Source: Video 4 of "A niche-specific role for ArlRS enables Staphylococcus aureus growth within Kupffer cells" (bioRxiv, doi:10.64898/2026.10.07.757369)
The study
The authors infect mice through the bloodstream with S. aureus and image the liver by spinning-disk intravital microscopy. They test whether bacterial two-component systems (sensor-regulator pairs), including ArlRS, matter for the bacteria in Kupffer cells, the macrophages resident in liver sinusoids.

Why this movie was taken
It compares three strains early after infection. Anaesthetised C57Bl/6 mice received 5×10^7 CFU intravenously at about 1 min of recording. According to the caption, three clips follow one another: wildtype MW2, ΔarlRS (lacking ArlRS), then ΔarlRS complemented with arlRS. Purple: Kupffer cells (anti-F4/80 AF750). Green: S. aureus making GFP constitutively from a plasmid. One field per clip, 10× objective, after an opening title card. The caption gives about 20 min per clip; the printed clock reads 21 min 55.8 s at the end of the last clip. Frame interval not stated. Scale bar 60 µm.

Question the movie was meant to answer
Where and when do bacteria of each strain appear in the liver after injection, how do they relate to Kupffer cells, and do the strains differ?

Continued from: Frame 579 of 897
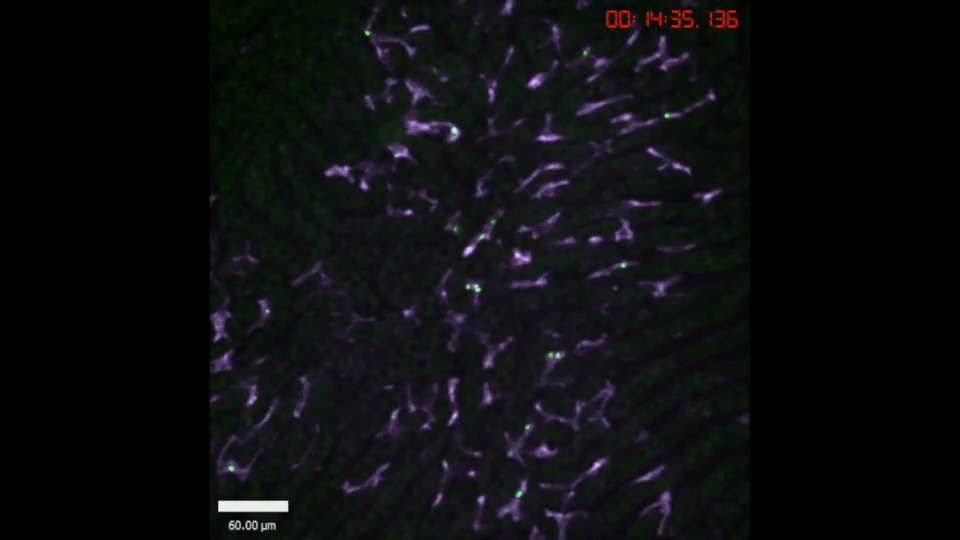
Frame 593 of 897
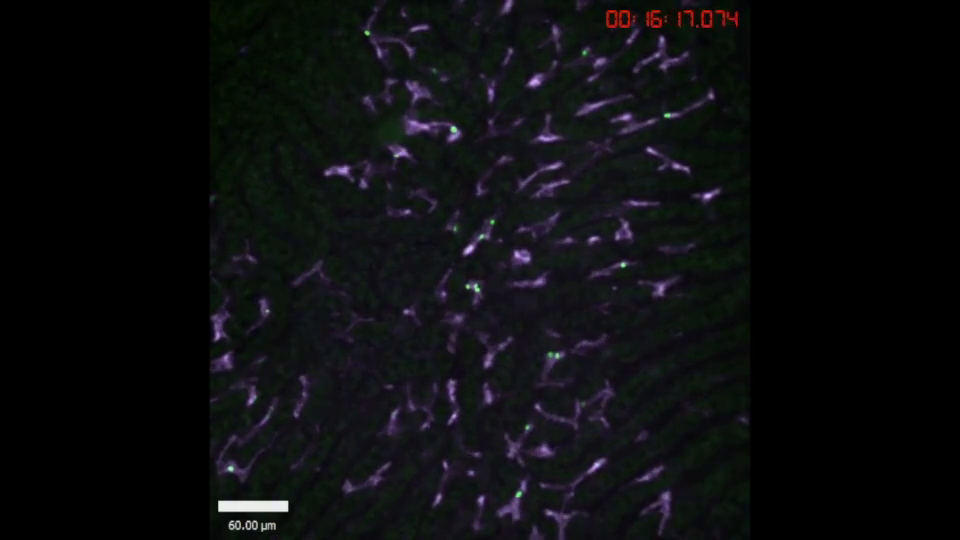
Kupffer cells are now in a holding phase. I see no lasting new ΔarlRS capture between 14 min 35 s and 16 min 17 s, and nearly all the bright foci stay on the same macrophages, including the adjacent pair on one cell tip and the cluster on another. Attachment therefore remains stable about 15 min after injection without ArlRS, while many Kupffer cells are still empty and the macrophage-poor sinusoids hold almost no bacteria.

On the hooked Kupffer cell, the bacterium stays at the tip, but F4/80 now lies more to one side of it than around it. That weakens my engulfment reading: a phagosome turning or moving in depth could explain it, but so could surface attachment. A central Kupffer cell with no visible GFP becomes rounder and ring-like, so small shape changes need not be responses to captured bacteria. The broad glows that flash on and off at the field edge and left side are probably stray light, not macrophage activation or dye leakage.

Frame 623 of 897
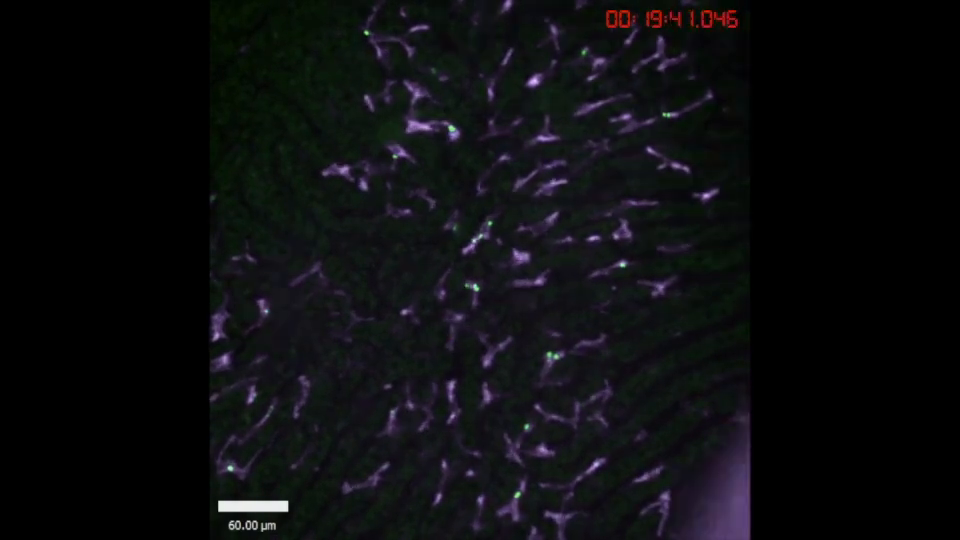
Kupffer cells are still holding the ΔarlRS bacteria nearly 19 min after injection, and the activity left to see is rearrangement on or inside them. No new capture lasts. A bright spot appears close to a Kupffer cell at 17 min 59 s, a similar one lies about 30 µm away past a neighbouring cell 20 s later, and neither is there at 18 min 40 s. This is probably one bacterium or clump moving and pausing along a sinusoid, passing at least one macrophage without being held, so the blood is not fully cleared.

On one long Kupffer cell process, a single focus resolves into two by 17 min 59 s, a few micrometres apart, and stays so. A central cell's lower focus also spreads into several dots. A loosening clump or phagosome traffic is likelier than growth on this timescale. One faint focus on a branched cell nearly fades; quenching, detachment or focus drift could do this.

The broad F4/80-channel haze at the field's corner is probably stray light. Overall, ΔarlRS resembles wildtype in early capture and retention, though intracellular fate remains untested here.

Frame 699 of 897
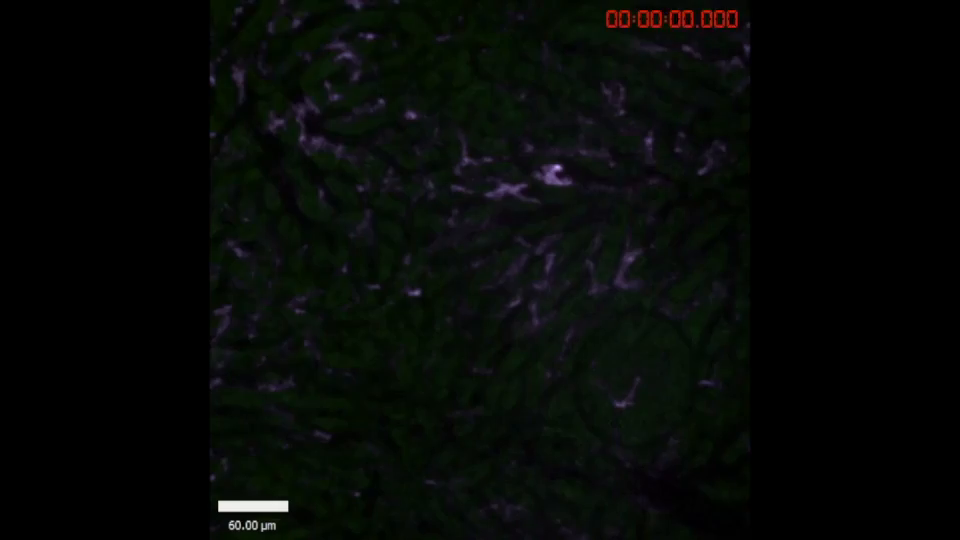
A third mouse's liver is at rest, about a minute before it receives the complemented strain, ΔarlRS with arlRS restored. No distinct GFP spots stand out, so new ones can be read as bacteria against the faint autofluorescence of the hepatocyte plates.

Kupffer cells again occupy the sinusoids before infection, but they look sparser, dimmer and more fragmented than in the ΔarlRS clip. Only a few have bright, complete outlines, and the lower central region has almost none. This could reflect a different lobular zone, natural variation, weaker antibody labelling or a focal plane that cuts through the cells. If macrophages are truly fewer here, less capture would say nothing about ArlRS; if they are only dimly labelled, bacteria they hold could seem unpartnered.

Complementation tests whether a mutant defect comes from losing ArlRS. Because ΔarlRS showed no obvious capture defect, there is little early phenotype to rescue, and prompt arrest on Kupffer cells is expected again.

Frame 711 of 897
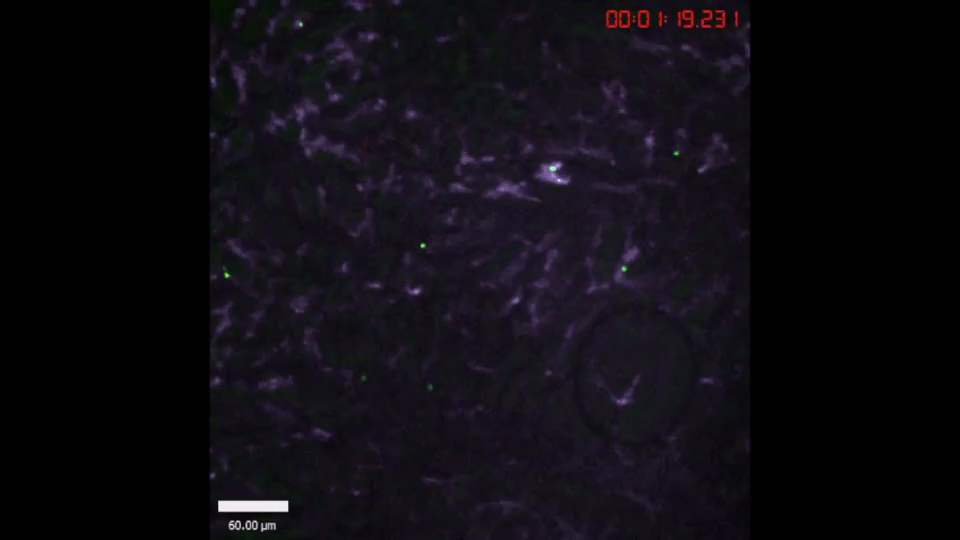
Blood is now delivering the complemented strain, and some bacteria already touch Kupffer cells. No new GFP spots are visible through 39 s; at 59 s a single curved object, about 10 to 15 µm long, lies in a wide dark channel and is gone by 1 min 19 s, fitting a bacterium or clump smeared by flow. By then about eight foci are present. One overlaps the brightest Kupffer cell, another sits on the L-shaped cell, and several have no clear F4/80 partner. First arrival matches the other strains, but persistence must show which are held.

The F4/80 channel brightens with the first bacterium, on one side at 59 s and across the field by 1 min 19 s, filling the dark channels and revealing thin processes where I saw almost no macrophages. Weak labelling therefore probably explains part of the apparent sparseness I noted at baseline. A milder rise followed the wildtype injection too, and the blood spaces fill first, so unbound antibody carried in with the bolus is the likeliest cause; stray light or a focus shift is less likely, and macrophage recruitment within 20 s very unlikely.

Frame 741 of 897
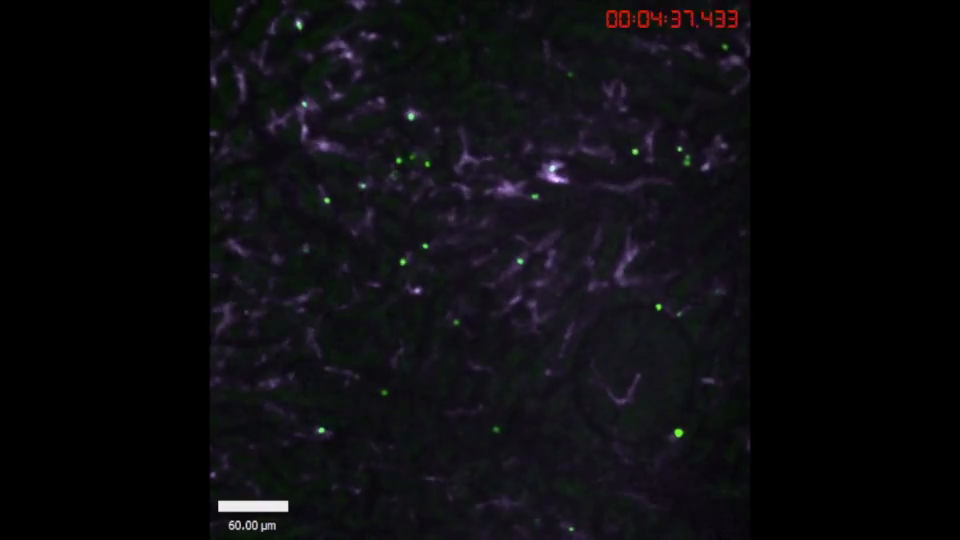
Liver cells, Kupffer cells among them, are now arresting the complemented strain quickly, with roughly two dozen GFP foci present at 4 min 37 s. One Kupffer cell holds a bacterium from 1 min 59 s and another from 2 min 58 s; further foci stop on F4/80 by 3 min 38 s. Single-view streaks at 1 min 59 s and 3 min 38 s indicate bacteria still in flow. The focus on the L-shaped cell dims in place over about a minute and is almost gone by 2 min 58 s. A gradual fade without movement fits sinking out of focus beneath the macrophage, or GFP loss, better than sudden detachment.

Many stable foci lack visible F4/80, more than with ΔarlRS. ArlRS-controlled surface proteins could favour other partners: in other work *S. aureus* without ArlRS or MgrA adheres poorly to endothelium and von Willebrand factor under flow (PMC6548404). Dim labelling or hidden processes could explain it too.

An unusually large GFP object, probably a clump, rests by 4 min, then moves about 20 µm between 4 min 17 s and 4 min 37 s, slow enough for rolling, and ends beside a faint F4/80 process. The F4/80 haze has thinned, though not to baseline, and macrophage outlines are sharper, which fits free antibody slowly leaving the plasma.

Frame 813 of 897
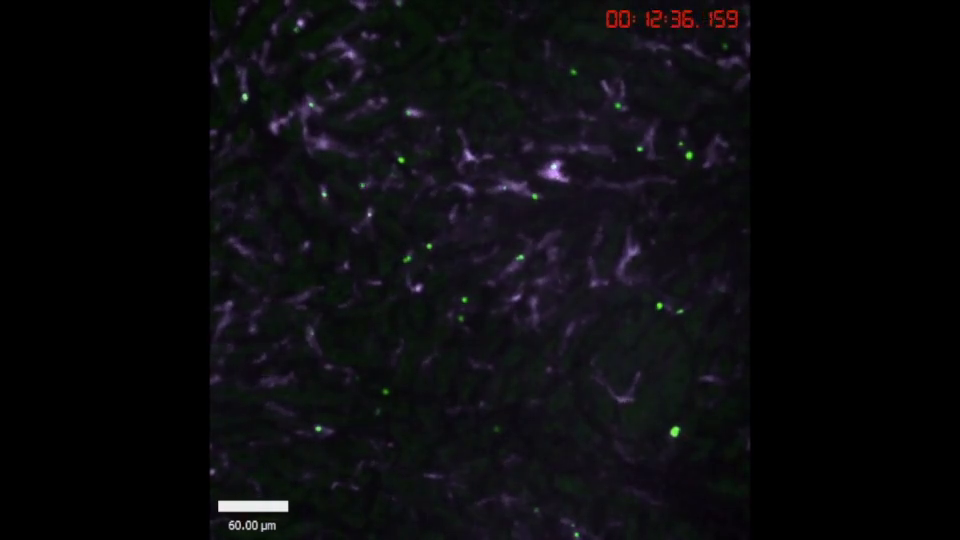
Kupffer cells keep catching the complemented strain, then mostly hold it, as in the other two clips. By 5 min 57 s the forked cell, a cell at the left edge and the far end of a cell already carrying one bacterium each gain a focus, and all keep it through 12 min 36 s. The last creeps about 8 µm along its cell in seven minutes, which the macrophage's membrane or phagosome traffic could drive. The large clump suspected of rolling is now firmly arrested. Two of three neighbouring foci without F4/80 are gone by 5 min 57 s, probably detached.

Disappearance is not always loss, however. Two other foci fade after about 5 min and foci return at the same places between 11 and 12 min, one of them beside a faint F4/80 process. On another cell, a focus dims by 7 min, recovers by 9 min and dims again as the macrophage elongates. Such reversals point to changing depth more than to acidification.

The brightest Kupffer cell changes from a notched shape to a more compact one by 8 min 36 s while its bacterium stays put; similar reshaping occurred in a cell without visible GFP. Two foci become close doublets by 8 min 36 s, from clump loosening or a new arrival more likely than division. Restoring arlRS has not visibly altered early capture.

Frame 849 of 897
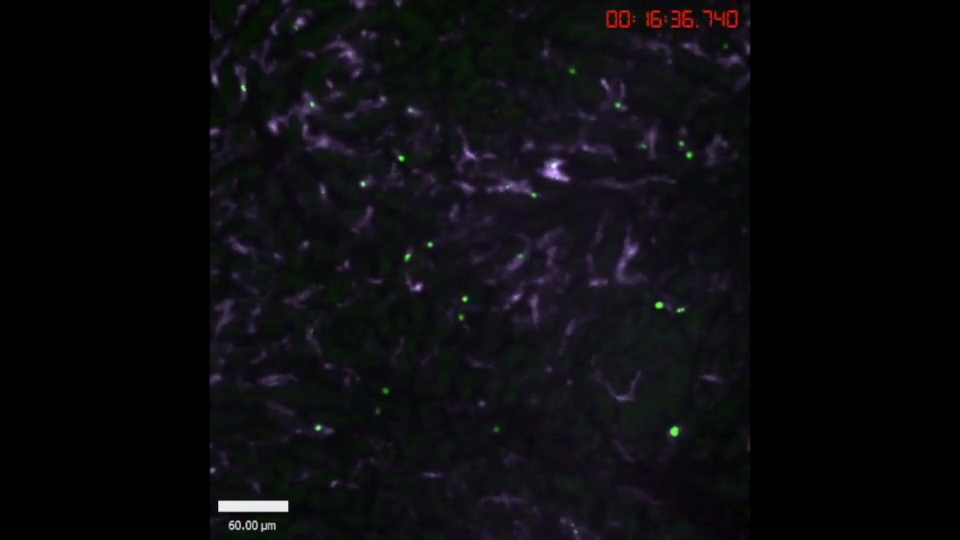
Kupffer cells have mostly stopped catching the complemented strain and are holding and repositioning what they have. I see no lasting new capture from 12 min 36 s to 16 min 37 s, and the large clump and most unpartnered foci stay put.

On a cell near the left edge, one bacterium creeps steadily about 8 µm along an F4/80 process while its neighbours stay in place, at roughly 2 µm per minute. Phagosome transport or movement of the macrophage process would fit, though sliding along the surface is possible. Near another process, a bright focus shifts slightly toward F4/80 and dims by 15 min 57 s, consistent with uptake and acidification, but not proving them.

On a long Kupffer cell, a faint focus brightens by 13 min 56 s and fades by 15 min 57 s; this reversal suggests changing depth more than one-way quenching. Two foci on smaller cells at the left disappear, through detachment, dimming or focus.

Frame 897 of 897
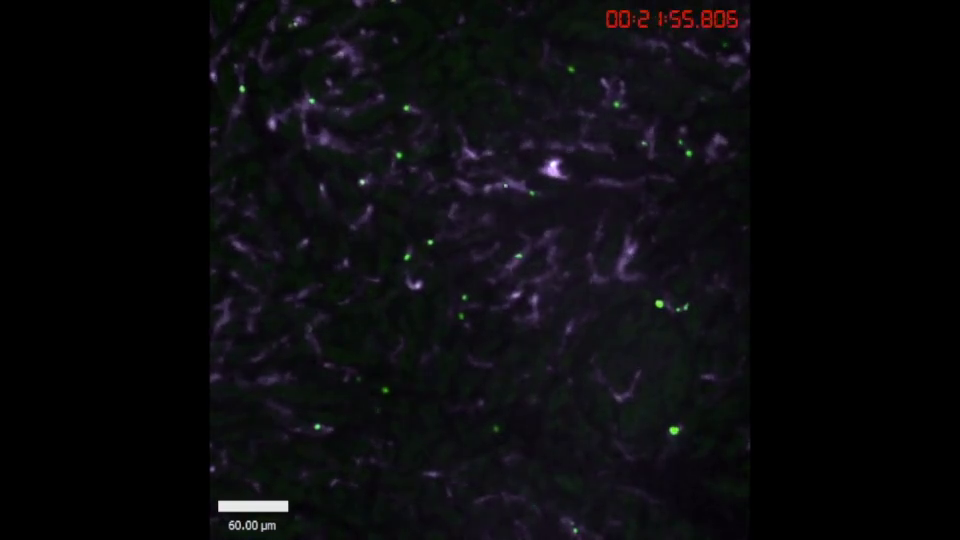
Kupffer cells are still holding the complemented strain about 21 min after injection, and bacteria may still be arriving. One small cell's faint focus brightens sharply between 20 min 16 s and 20 min 56 s and stays bright to the end. A late capture beside the first is likely, though a shift in depth is possible. A flash on a nearby cell at 20 min 56 s does not last.

Near the large arrested focus on the right, the doublet opens by 18 min 17 s into several small dots strung along a faint F4/80 process. A loosening clump or separating phagosomes fits better than growth. A neighbouring cup-shaped Kupffer cell bends further without visible GFP, so reshaping need not mean uptake.

Across the three clips, arrest starts promptly and most foci persist with or without ArlRS. Foci lacking F4/80 are commoner in wildtype and complemented clips, but one field each cannot establish this as a strain effect. Any ArlRS role may lie after capture, in killing or survival, which these 20 minutes cannot show.

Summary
Kupffer cells sit in the liver sinusoids as a fixed filter, so bacteria reach them by blood flow rather than by macrophage migration. All three clips begin with resting tissue. Bacteria first appear just after injection: wildtype by 1 min 2 s, ΔarlRS by 1 min 21 s, the complemented strain by 59 s. Some smear into single-frame streaks, probably because they are still in flow; others stop on F4/80-positive cells and stay. Held foci level off within about 4 to 7 min of injection, near 35 to 40 (wildtype), 20 (ΔarlRS) and 27 (complemented) per field, while many Kupffer cells stay empty. Later captures are sparse, the last clear ones near 15.5 min (wildtype), 8 min (ΔarlRS) and, probably, after 20 min (complemented); the plateau probably reflects clearing blood. Most foci then persist, while some shift, split, merge, dim or detach, and bright ΔarlRS foci drop to about 16, partly through softening focus. Phagosome traffic could explain the rearrangements, but these images cannot separate bacteria inside a macrophage from bacteria on its surface.

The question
The movie answers this partly. Timing and location are clear: bacteria of every strain arrive about when injected, and many stop on resident Kupffer cells within a minute or two (frames 205–265, 449–481 and 699–741). About 88% (wildtype), 96% (ΔarlRS) and 74% (complemented) of lasting foci lie within about 8 µm of F4/80, against roughly 40 to 55% of random positions, so the association is not chance. In a companion clip of a liver depleted of Kupffer cells, only about five bacterial foci are visible. Most foci are retained to the end of each clip (frames 373, 623 and 897). I see no obvious capture defect without ArlRS, and complementation changes nothing that one field can establish, so ArlRS is not required for early arrest. The different foci counts cannot be read as a strain effect, because each strain has one field, and macrophage density, labelling and display differ. Uptake, killing and survival are not resolved here; in a companion movie at 10 h, wildtype forms a cluster of many cocci and ΔarlRS only one or two, so a difference after capture is plausible.

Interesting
1. Some Kupffer cells catch two or three bacteria while neighbours catch none (frames 285 and 481), and one held wildtype focus is met by a passing object and becomes a lasting doublet (10 min 22 s). Favourable flow, more receptor, or bacteria sticking together could explain this. The pattern is clear, but chance alone might produce it. Test: compare counts per cell with a random model, alongside flow mapping and CRIg staining.

2. Some foci arrest stably without visible F4/80, more often with wildtype (6 of 48) and complemented bacteria (9 of 35) than with ΔarlRS (1 of 26, at the field edge). Endothelium or platelets could hold them; in other work, losing ArlRS or MgrA weakens adhesion to endothelium and von Willebrand factor under flow (PMC6548404). I am confident they exist, but not that strain matters, because dim labelling could hide macrophages. Test: co-label these cells, image in depth, repeat across mice, and compare strains after Kupffer cell depletion.

3. Held foci split, merge or creep by about 8 to 10 µm at 1 to 2 µm per minute: inward on a hooked cell (ΔarlRS, frame 579) and along processes (frames 813 and 849). Active uptake or phagosome transport is plausible, with moderate to low confidence; sliding or clump loosening remain possible, and some foci vanish and return in place, so depth changes matter. Test: faster confocal stacks with a pH-sensitive bacterial label, an outside-only antibody stain and cytoskeletal inhibitors.

